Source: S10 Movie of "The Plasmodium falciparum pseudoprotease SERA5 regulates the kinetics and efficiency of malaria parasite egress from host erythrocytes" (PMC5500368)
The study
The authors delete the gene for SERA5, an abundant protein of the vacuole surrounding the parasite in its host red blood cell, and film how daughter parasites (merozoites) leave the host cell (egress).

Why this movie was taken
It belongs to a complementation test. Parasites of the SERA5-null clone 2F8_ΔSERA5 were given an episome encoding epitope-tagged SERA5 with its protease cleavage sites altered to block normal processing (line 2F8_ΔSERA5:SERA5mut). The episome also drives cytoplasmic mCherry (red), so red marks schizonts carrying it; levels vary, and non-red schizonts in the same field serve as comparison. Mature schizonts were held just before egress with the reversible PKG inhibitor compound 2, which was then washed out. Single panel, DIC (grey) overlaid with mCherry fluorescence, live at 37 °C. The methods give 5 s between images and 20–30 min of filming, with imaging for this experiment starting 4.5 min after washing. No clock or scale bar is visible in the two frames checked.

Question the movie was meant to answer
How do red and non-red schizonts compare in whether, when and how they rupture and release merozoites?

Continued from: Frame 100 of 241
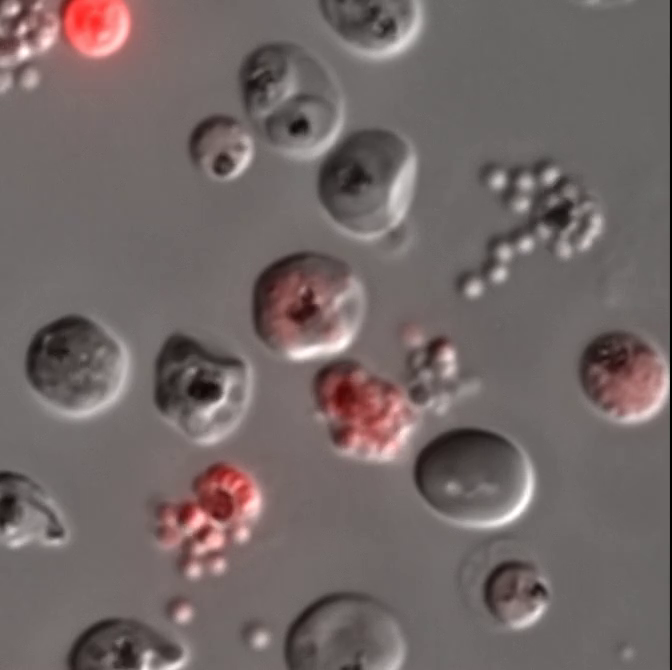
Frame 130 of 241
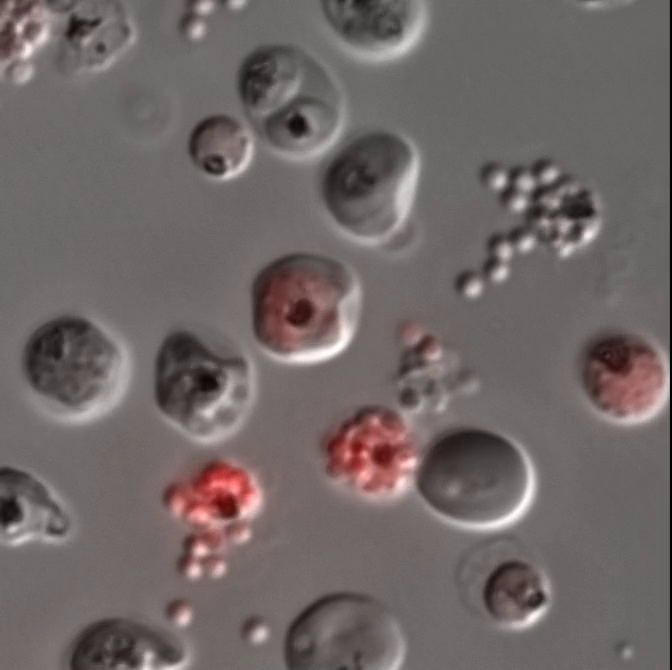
The brightest mCherry cell loses its soluble reporter without visibly releasing merozoites. Within a single nominal 5 s step it collapses from smooth and intensely labelled to angular, at least half of its mCherry gone and irregular pigment now visible; the rest drains to almost nothing over the next minute or so. A sudden start with a change of shape fits leakage through opened parasite and host membranes, not bleaching, and other labelled cells stay bright. No merozoites show inside, so this is probably death of a parasite that was not a ripe schizont, rather than egress. Without its glare, the second-rupture merozoites are still weakly mCherry-positive.

The lumpy mCherry-positive parasite holds its two lobes for about a minute and a half, then rounds up within one nominal 5 s step. A thin pale rim now surrounds discrete merozoites, which shift about inside it for the rest of the interval, ending as a rosette around the residual body. This is probably the vacuole giving way inside a host membrane that still holds everything together: the merozoites are freed from their packing, but none has escaped.

The earlier labelled cluster folds its side group inward, still attached.

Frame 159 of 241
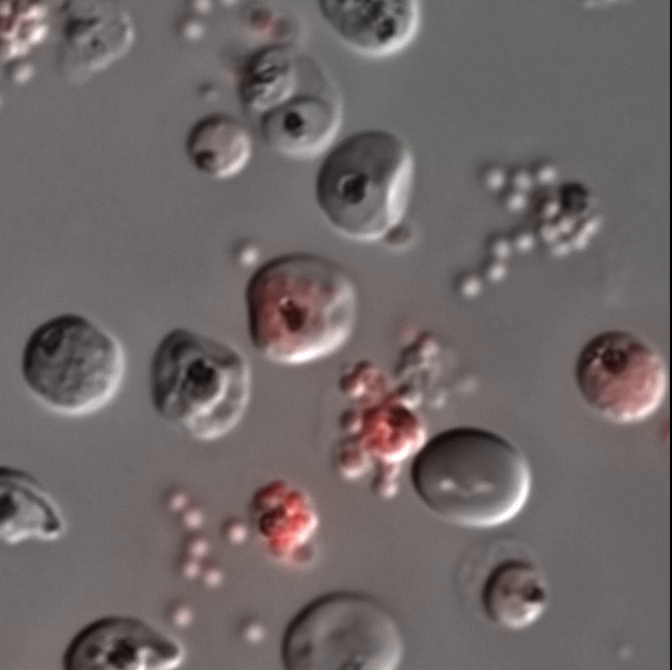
The lumpy mCherry-positive parasite now clearly completes egress. Its compact rosette bursts within a single nominal 5 s step, about 75 s after it rounded up: labelled merozoites push out in knobby arms, which spread a little more over the next minute and then hold. A faint, thin film lies along one side afterwards, probably the emptied red cell membrane. Rounding and loosening first, then a sudden opening, fits vacuole breakdown followed by rupture of the red cell membrane. The merozoites stay joined as one cluster, although the residual body already lies toward one side of it.

The earlier labelled cluster holds its shape, then splits within about 15 s: the pigment-bearing knot moves away, leaving a row of single merozoites and shedding another by the end. Those left behind probably adhere to the glass, while the rest stay held together in the knot. A labelled body drifts past just before, which suggests flow helped, so this is not clean active dispersal.

The first mCherry-negative cluster keeps its layout. Two clearly episome-bearing schizonts have thus ruptured with poor dispersal, but so did the mCherry-negative one.

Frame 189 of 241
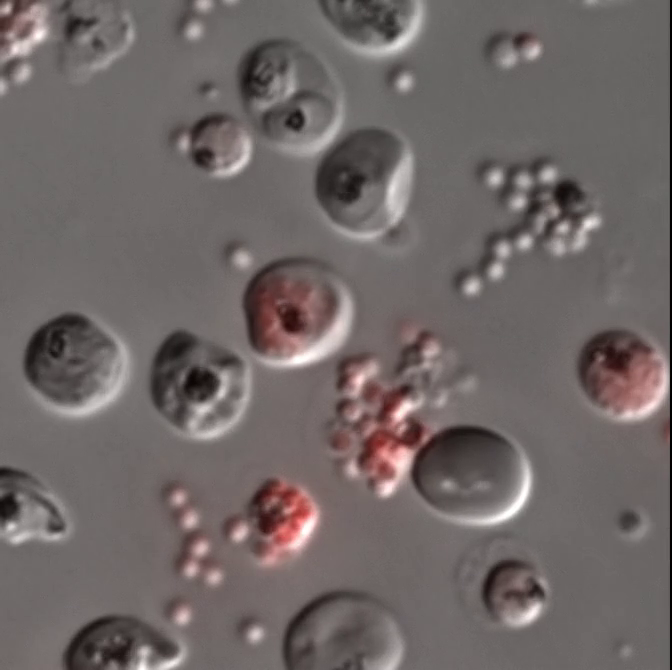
The SERA5mut episome-bearing merozoites from the latest rupture loosen without scattering. Their bright core opens within a nominal 30 s, exposing the pigment body as a discrete sphere at the cluster's edge against the uninfected red cell; the merozoites then rearrange slowly and separate further by the end, still as a group. With the residual body off to one side, it probably cannot hold them all directly, so merozoite-to-merozoite adhesion or leftover membrane becomes more plausible.

In the earlier labelled cluster, the knot rocks and its trailing merozoites swing beneath it without detaching, whereas the shed row barely moves. This fits loose, passive motion of the knot and firm adhesion of the row to the glass.

The labelled schizont near the field edge stays enclosed, as do its intact mCherry-negative neighbours. A merozoite-sized body settles against a small pigmented parasite's cell, but no invasion is visible. Weak dispersal in both groups still leaves the effect of SERA5mut unresolved.

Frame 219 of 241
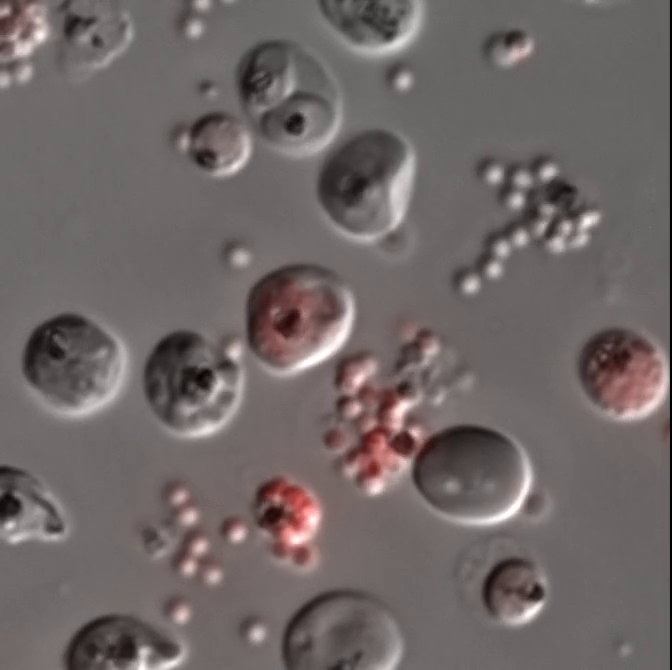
The merozoites of both ruptured SERA5mut episome-bearing schizonts stay grouped over a nominal 2.5 min, with no new egress. In the earlier cluster, the knot turns to expose its pigment body at the edge, and two merozoites swing below it, at times in line, without detaching. They hang from other merozoites, not visibly from the pigment, so my earlier view that the residual body holds this cluster looks incomplete; adhesion between merozoites or unseen membrane probably contributes. The shed row stays put, fitting attachment to the glass. The later cluster loosens slightly as one merozoite moves outward at its edge.

The labelled schizont near the field edge remains enclosed about 18 min into filming. The pigmented mCherry-negative cell beside the notched parasite rounds out and its pigment shifts, probably by turning. A merozoite-sized body lodges between those two cells and another reaches the uninfected red cell, but neither visibly invades. The mCherry-negative cluster also holds its layout, so poor dispersal still does not separate the groups.

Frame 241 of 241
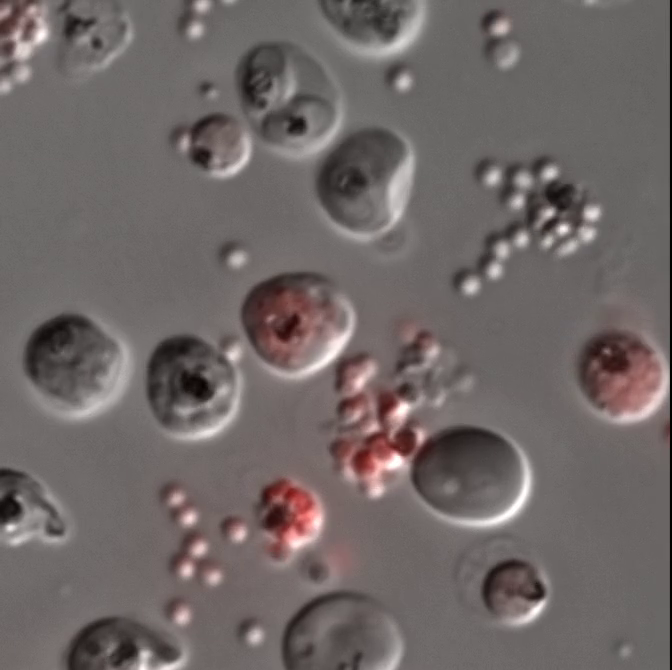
The system has largely run its course: no schizont ruptures in this last nominal 110 s, and the SERA5mut episome-bearing merozoites still do not scatter. The knot's trailing merozoites swing beneath it without detaching. In the later cluster, the merozoite that had moved outward is drawn back in, so it was probably still tethered. In the mCherry-negative cluster, merozoites near the pigment shift and line up in a curved row while the chain stays fixed, as if only the chain adheres to the glass.

The merozoite-sized body at the uninfected red cell is gone in the next frame, within 5 s; that cell shows no distortion, so it drifted past rather than invaded. The labelled schizont near the field edge remains enclosed and keeps its mCherry, so the faint signal beside it is more likely a defocused passing body than leakage.

Two clearly episome-positive schizonts ruptured roughly 4 and 10 min after the first mCherry-negative one. That is not good evidence of delay, since in the companion movie of the SERA5-null clone schizonts go on rupturing until about 19 min. The movie shows that rupture is possible and dispersal poor in both groups.

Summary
Mature *P. falciparum* schizonts must open the vacuole membrane, then the red cell membrane, to release merozoites. In other work, PKG triggers discharge of SUB1 into the vacuole [PMC3649973], where it cleaves SERA5 and other proteins; the vacuole rounds up and ruptures, then the red cell membrane opens and curls [PMC11731718]. Washing out compound 2 should restart this; the movie shows only the later mechanical steps. Times are nominal, from the start of filming (about 4.5 min after washout).

An mCherry-negative schizont ruptured at about 0.8 min. A weakly labelled one followed at about 3.2 min. The strongly labelled, petal-lobed schizont rounded up, became granular and opened at about 5.1 min. The lumpy labelled one became knobby and two-lobed by 8 min, rounded up at about 9.8 min with its merozoites loose inside a closed rim, and burst at about 11.1 min. Each opening took no more than one 5 s step. Merozoites from all four ruptures stayed partly clustered. The brightest mCherry cell collapsed at about 8.6 min and lost its reporter over the next minute or so without visible release. Other labelled and unlabelled cells remained enclosed at 20 min.

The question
Mostly answered for dispersal, not for timing. Schizonts of both kinds rupture: one mCherry-negative (frame 10), one weakly positive (frame 39) and two clearly positive (frames 62 and 134). Labelled merozoites stayed clumped, like the unlabelled ones (frames 100 and 241) and like the SERA5-null clone in its own movie (S4), whose legend describes accelerated and abortive egress. With a wild-type SERA5 episome (S9), labelled schizonts instead scatter many single merozoites: the area they span more than doubles within a minute, against about 1.4-fold for the petal-lobed schizont here. So SERA5 that cannot be processed normally does not appear to restore dispersal, which suggests that its cleavage matters; few cells, settling and flow limit this. Labelled cells ruptured later than the one unlabelled cell, but SERA5-null schizonts in S4 keep rupturing until about 19 min, so this is not a measured delay or partial rescue. mCherry does not report the amount of SERA5mut, and several unruptured cells may have been immature.

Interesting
1. The brightest mCherry cell collapsed within 5 s, losing at least half its reporter, and left a pigmented, angular remnant (frames 103–130, 241). Leakage through parasite and host membranes, probably death of a parasite that was not a ripe schizont, fits well; I am confident of the loss, less of the cause. Imaging a membrane-impermeant DNA dye with a parasite membrane marker, at varied light dose, would test this.

2. The lumpy labelled parasite showed two separate steps: knobby for minutes, it rounded up with loosened merozoites at frame 119 and burst 75 s later at frame 134. The knobby phase resembles the "flower" stage described before egress, when the host cell shrinks around the vacuole [PMC3564835]; the rounding is probably vacuole breakdown inside a still-closed host cell. My confidence is good for the two steps, moderate for their identity. Vacuole and red cell membrane markers with fluorescent phalloidin entry would time each one.

3. Some merozoites stayed linked away from the residual body: a chain in the mCherry-negative cluster, swinging pairs in a labelled one (frames 25, 189–241). Surface adhesion or unseen membrane could join them. I am confident of linkage in the swinging pairs, less in the settled chain, and unsure of the mechanism. Gentle flow and electron microscopy, beside wild-type-complemented parasites, would help distinguish these.

